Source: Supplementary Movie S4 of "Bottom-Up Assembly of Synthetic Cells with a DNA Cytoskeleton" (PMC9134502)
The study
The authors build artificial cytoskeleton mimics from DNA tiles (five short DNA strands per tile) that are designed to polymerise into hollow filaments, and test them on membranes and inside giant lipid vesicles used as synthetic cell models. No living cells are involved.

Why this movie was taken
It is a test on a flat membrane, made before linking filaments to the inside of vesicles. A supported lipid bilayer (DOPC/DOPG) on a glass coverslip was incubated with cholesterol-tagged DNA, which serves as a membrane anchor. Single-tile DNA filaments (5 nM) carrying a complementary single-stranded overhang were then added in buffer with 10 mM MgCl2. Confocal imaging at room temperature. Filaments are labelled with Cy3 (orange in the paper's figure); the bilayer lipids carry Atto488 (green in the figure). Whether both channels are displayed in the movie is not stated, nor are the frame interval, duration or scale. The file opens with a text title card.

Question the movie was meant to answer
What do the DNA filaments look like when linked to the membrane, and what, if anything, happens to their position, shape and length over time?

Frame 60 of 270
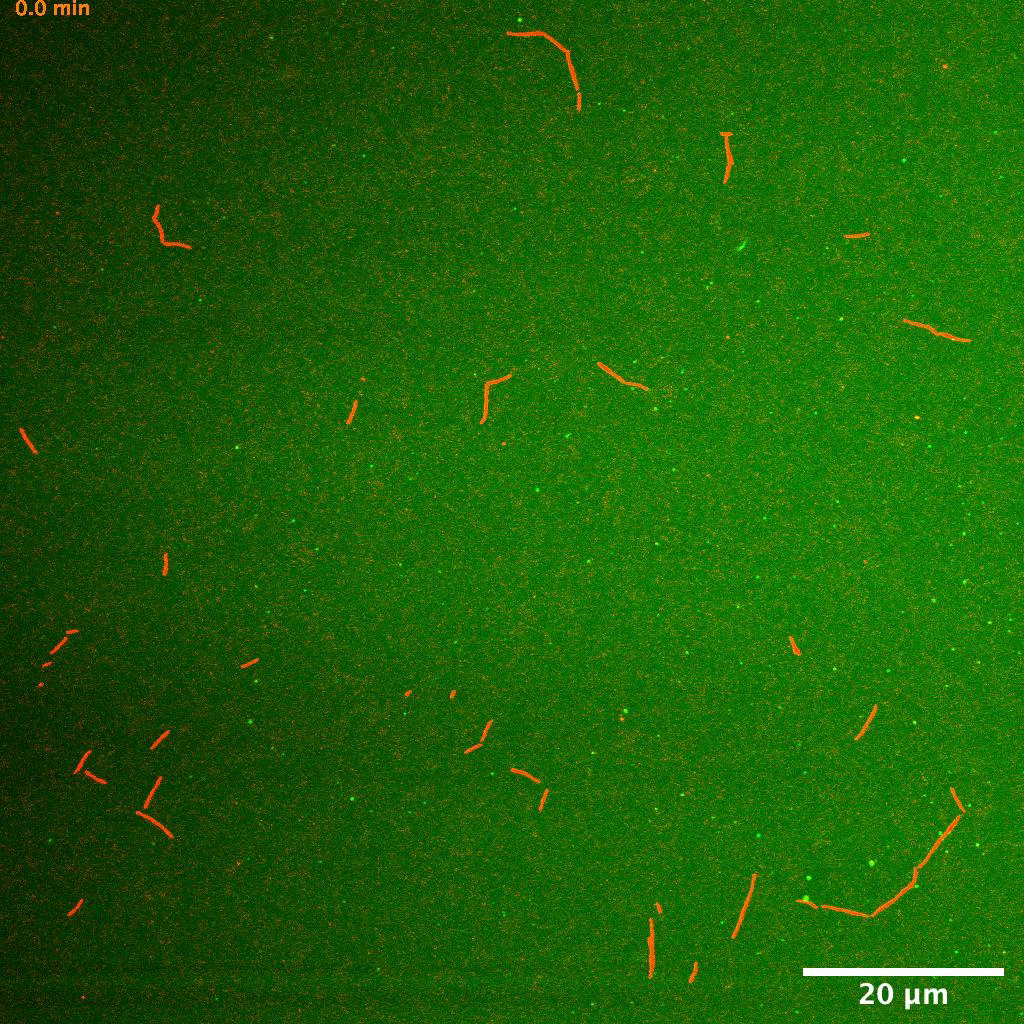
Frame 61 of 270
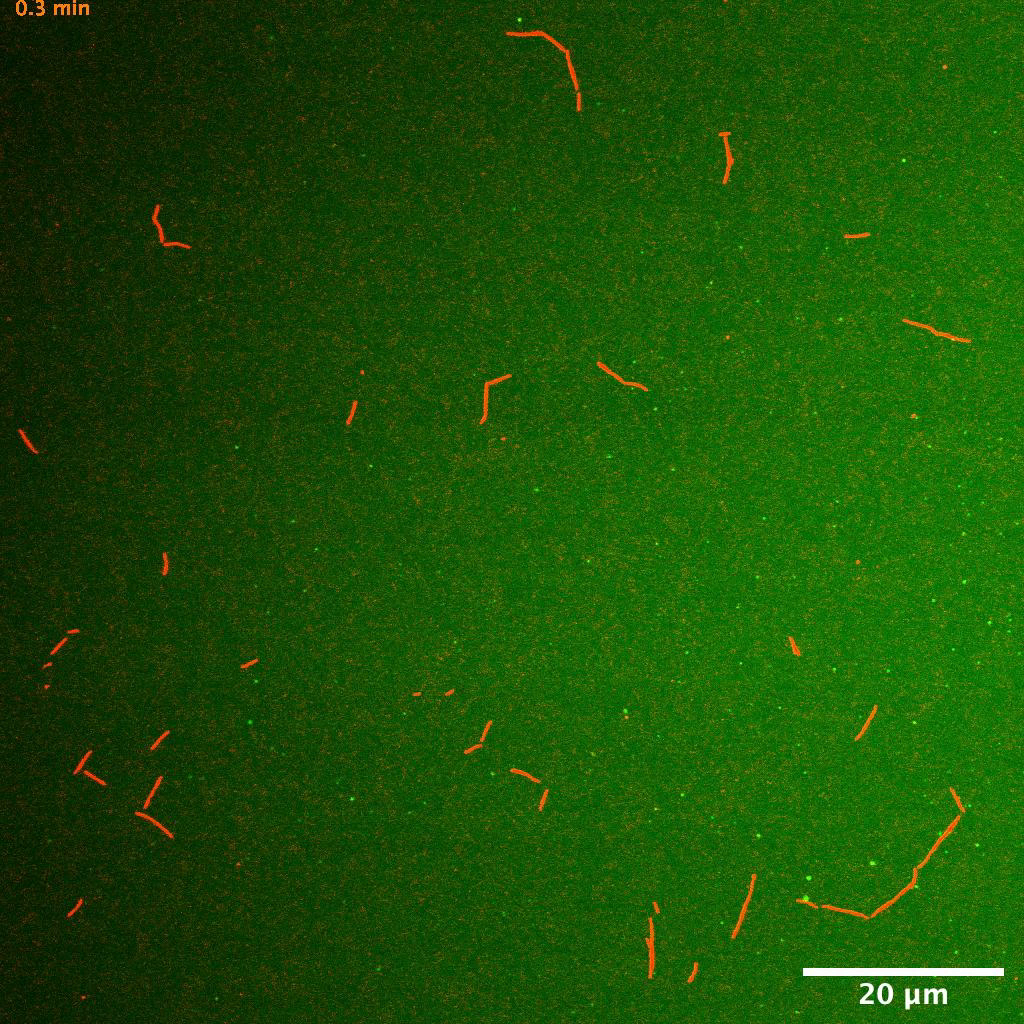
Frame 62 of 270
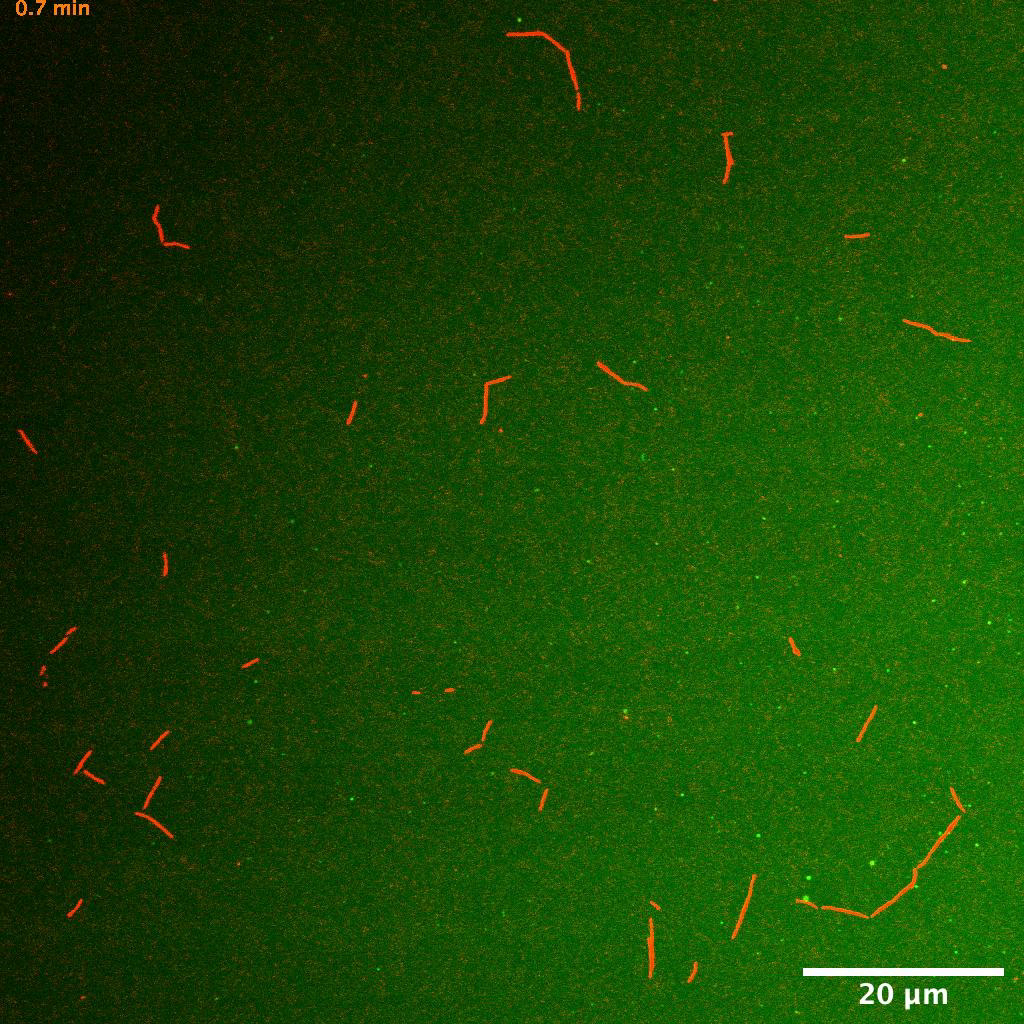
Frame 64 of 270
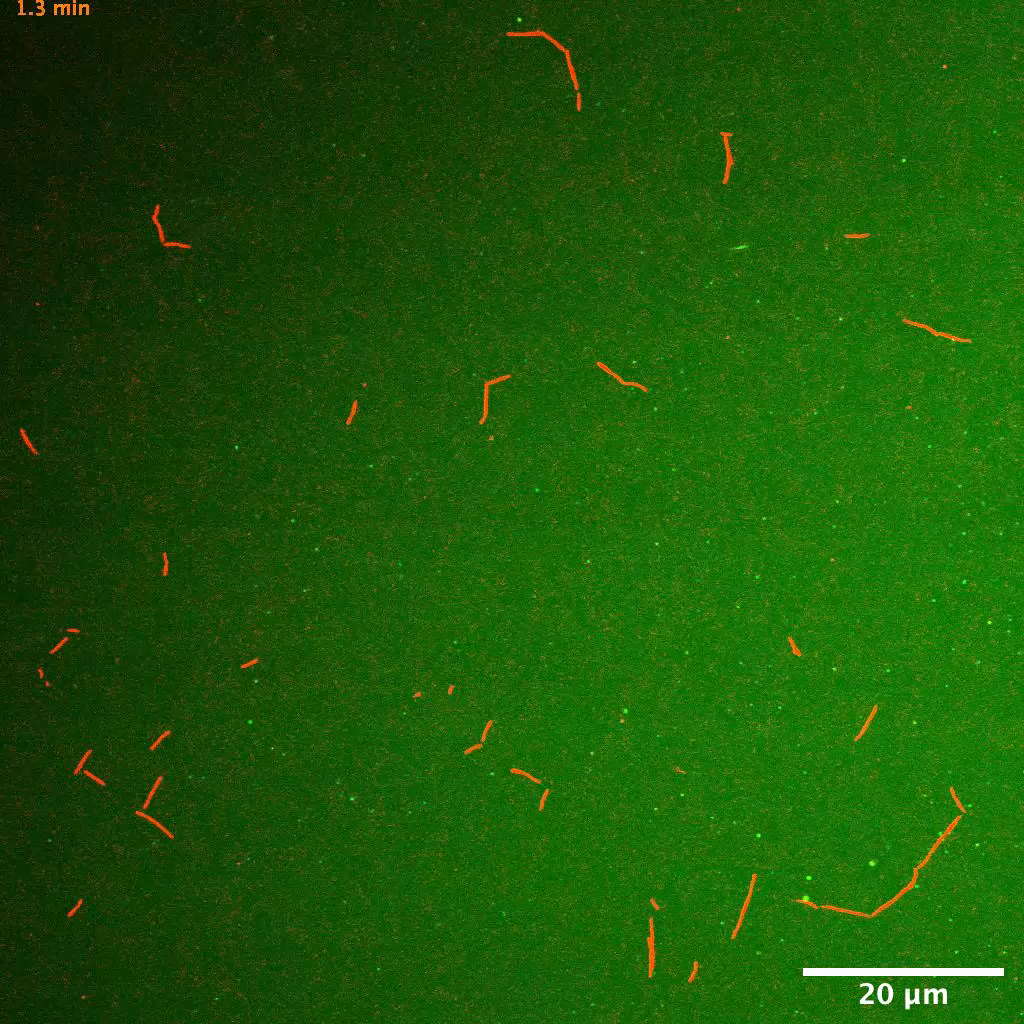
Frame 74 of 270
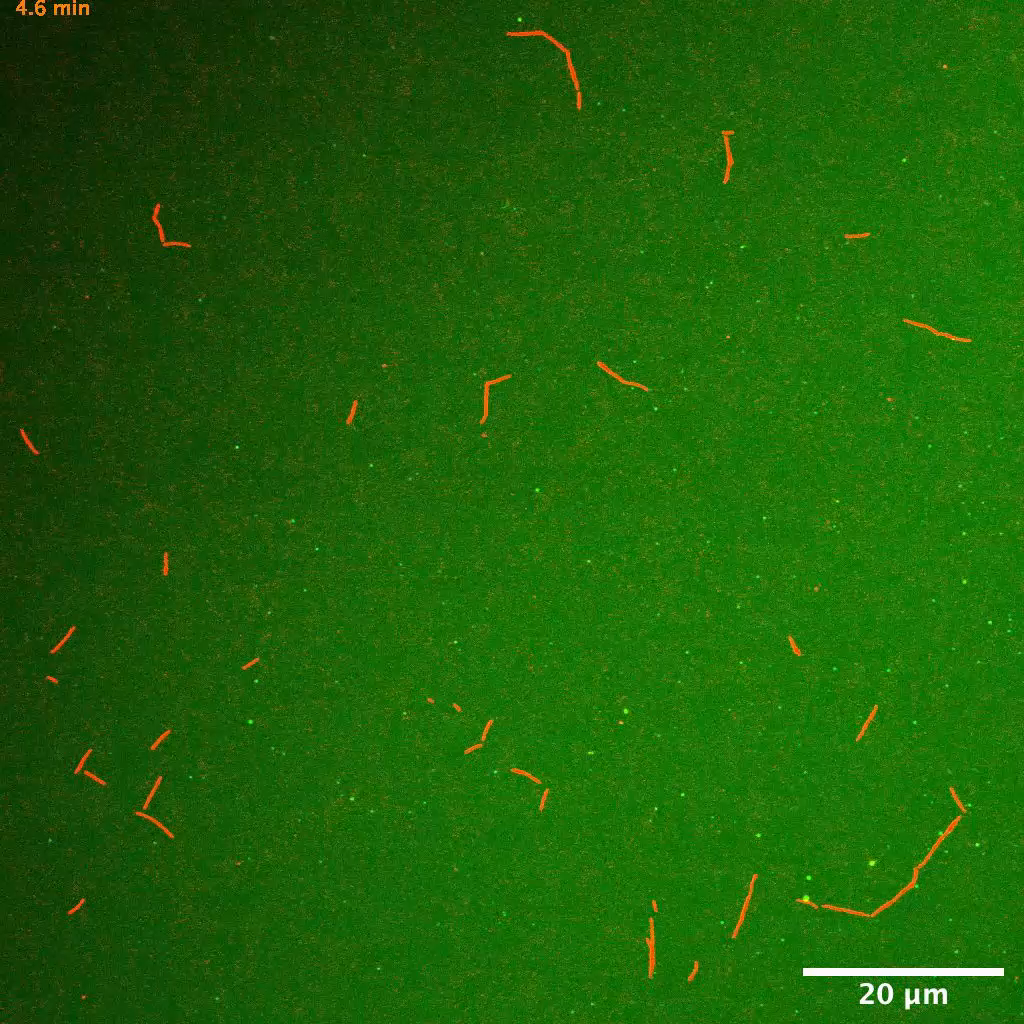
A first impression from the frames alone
Mobile DNA filaments slow down one by one, as if anchors stick progressively. Seen: three short pieces keep rotating and sliding, but their 20-second steps shrink from about 0.3-0.45 µm in the first minutes to about 0.07-0.24 µm at the end. A fourth turns freely and is still from about 3 min onward. A small Cy3 speck still moves about 1 µm late on. Known: objects on a fluid bilayer with constant drag should not age in this way. Inference: each filament gains pinned contacts with time (bilayer defects, magnesium bridges to lipid or glass, or recruitment of more cholesterol anchors through unused overhangs). The background does not mention ageing. If real, diffusion constants would depend on when they are measured.

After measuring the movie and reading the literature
Two of four moving DNA rods stop abruptly
On one patch of flat artificial membrane, 24 of 28 trackable DNA filaments are already stuck when filming starts; of the four that still move, two stop abruptly, one slows about fourfold in diffusion and one slows only weakly.

What cannot be settled comes first. There is one field with four moving pieces, no time of filament addition and no condition without anchors, so a cause or a true ageing effect cannot be tested. Two arrests against no release is compatible with steady trapping and release (p 0.5), and four of four pieces slowing gives only p 0.06 by sign test.

The movie shows cholesterol-linked DNA filaments on a glass-supported bilayer for 25 min. Of 28 filaments tracked at both ends, 24 are still from the start and remain so; their small loss of jitter (15%) is not significant, so drift or image quality does not explain the slowing of the others. The four movers all take smaller steps at the end, but in different ways. The piece beside the 6.5 µm filament jitters for 3 min and then stops at the noise floor. The rod made by joining keeps constant mobility from frame 67 to 120 and then stops; its apparent gradual decline came from counting separate fragments before they joined. Piece A drops about fourfold in diffusion near frame 78. Piece B slows weakly, without a significant change-point. A single step clearly beats a smooth decline for two of four pieces; for A and B the data cannot choose.

Small Cy3 specks do not slow: a twofold shrinkage of their steps would have been found 99% of the time, a 1.3-fold one only 31%. They become fewer, and what they are is unknown. Membrane-wide stiffening is thus unlikely but not excluded if mild.

The best reading is local pinning or trapping of single rods (inference). The pin is unidentified: visible green specks are not closer to arrest sites than chance, and glass contact, magnesium bridges, cholesterol insertion and light damage remain open. Even the movers were hundreds of times slower than the paper's FRAP value, though the movie and Fig 3b scale bars disagree by eye about 3.5 times.

The paper calls the filaments diffusive and reports growth and breakage; it gives no immobile fraction or time dependence. The nearest paper opened reports three-cholesterol DNA nanopores going from mostly mobile to mostly stationary within an hour. What remains new is small: two rods seen stopping one at a time. Repetition in the paper's other movies is not testable.

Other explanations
1. Gradual gain of contacts or anchors on each filament (first reader): could fit A and B (2 of 4); contradicted by C, flat until frame 120, and by the step form of D; about 15% as main cause.
2. Steady trap-and-release, with movers picked because they moved at the start: also local trapping, but no ageing. 2 arrests against 0 releases cannot exclude it; late pose changes at frames 87, 96-105 and 116 show that parts of still filaments can come loose. About 50% as the account of the overall slowdown.
3. Global membrane stiffening: a twofold slowing of specks is excluded at 99% power, but 1.3-fold is not; speck identity unknown; about 5%.
4. Light-induced crosslinking or damage: no dark control; about 10%.
5. Drift, noise, codec: still filaments change by a median 15%, not significant, far less than the 1.7 to 4.6-fold fall in the movers; about 2%.
6. Growth raising drag: A and D intensity flat, C up about 20% after joining and B about 15%; too little to stop a rod; about 2%.
7. Joining: explains loss of the piece near (72,631) and the changed size of C before frame 67, not the later stops.
These are not all exclusive (2 is a form of the best explanation).

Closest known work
Nearest: PMC5906680 (passages read). DNA nanopores with three cholesterols on a polymer-supported membrane go from over 80% mobile to over 80% stationary within 1 h; one-cholesterol pores stay mobile. Same: multi-cholesterol DNA objects lose mobility with time, assigned there to contacts below the bilayer. Differs: nanometre pores, polymer cushion, population at two times; the slow-diffusing fraction was almost absent on plain glass bilayers. Left as new: only that two micrometre-scale rods are seen stopping individually in one step.
PMC13329991 (passages): multi-anchor DNA origami confined or immobile on cells; no ageing shown in the passages read.
PMC10217107 (passages): simulated DNA on charged supported bilayers, subdiffusion and random traps; cationic lipid.
PMC3828148 (passages): simulated virions gather receptors and become nearly immobile, on microsecond scale.
PMC4560778 (passages): DNA origami mobile on mica-supported bilayers with divalent cations.
Johnson-Buck 2014 (DNA-cholesterol barges) seen only in a reference list; not opened.

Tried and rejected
Progressive decline of C: gone once frames before joining and after 120 are left out. Pinning at visible green specks: C stops 13 px from the nearest fixed speck in the early map but 53 px in the late map, D 14 px, A 29-30 px, against a random median of 17-19 px; the spot near C at (76,685) is present throughout, brightest mid-movie; no association shown. Speck slowing: none, with power stated; changing the linking gate to 12 or 40 px does not alter this. Growth of A or D: none. Frames 195-270 replay the same clip, not a repeat. Releases: none to sustained motion; the pose-change detector does find the known joining at frames 67-69.

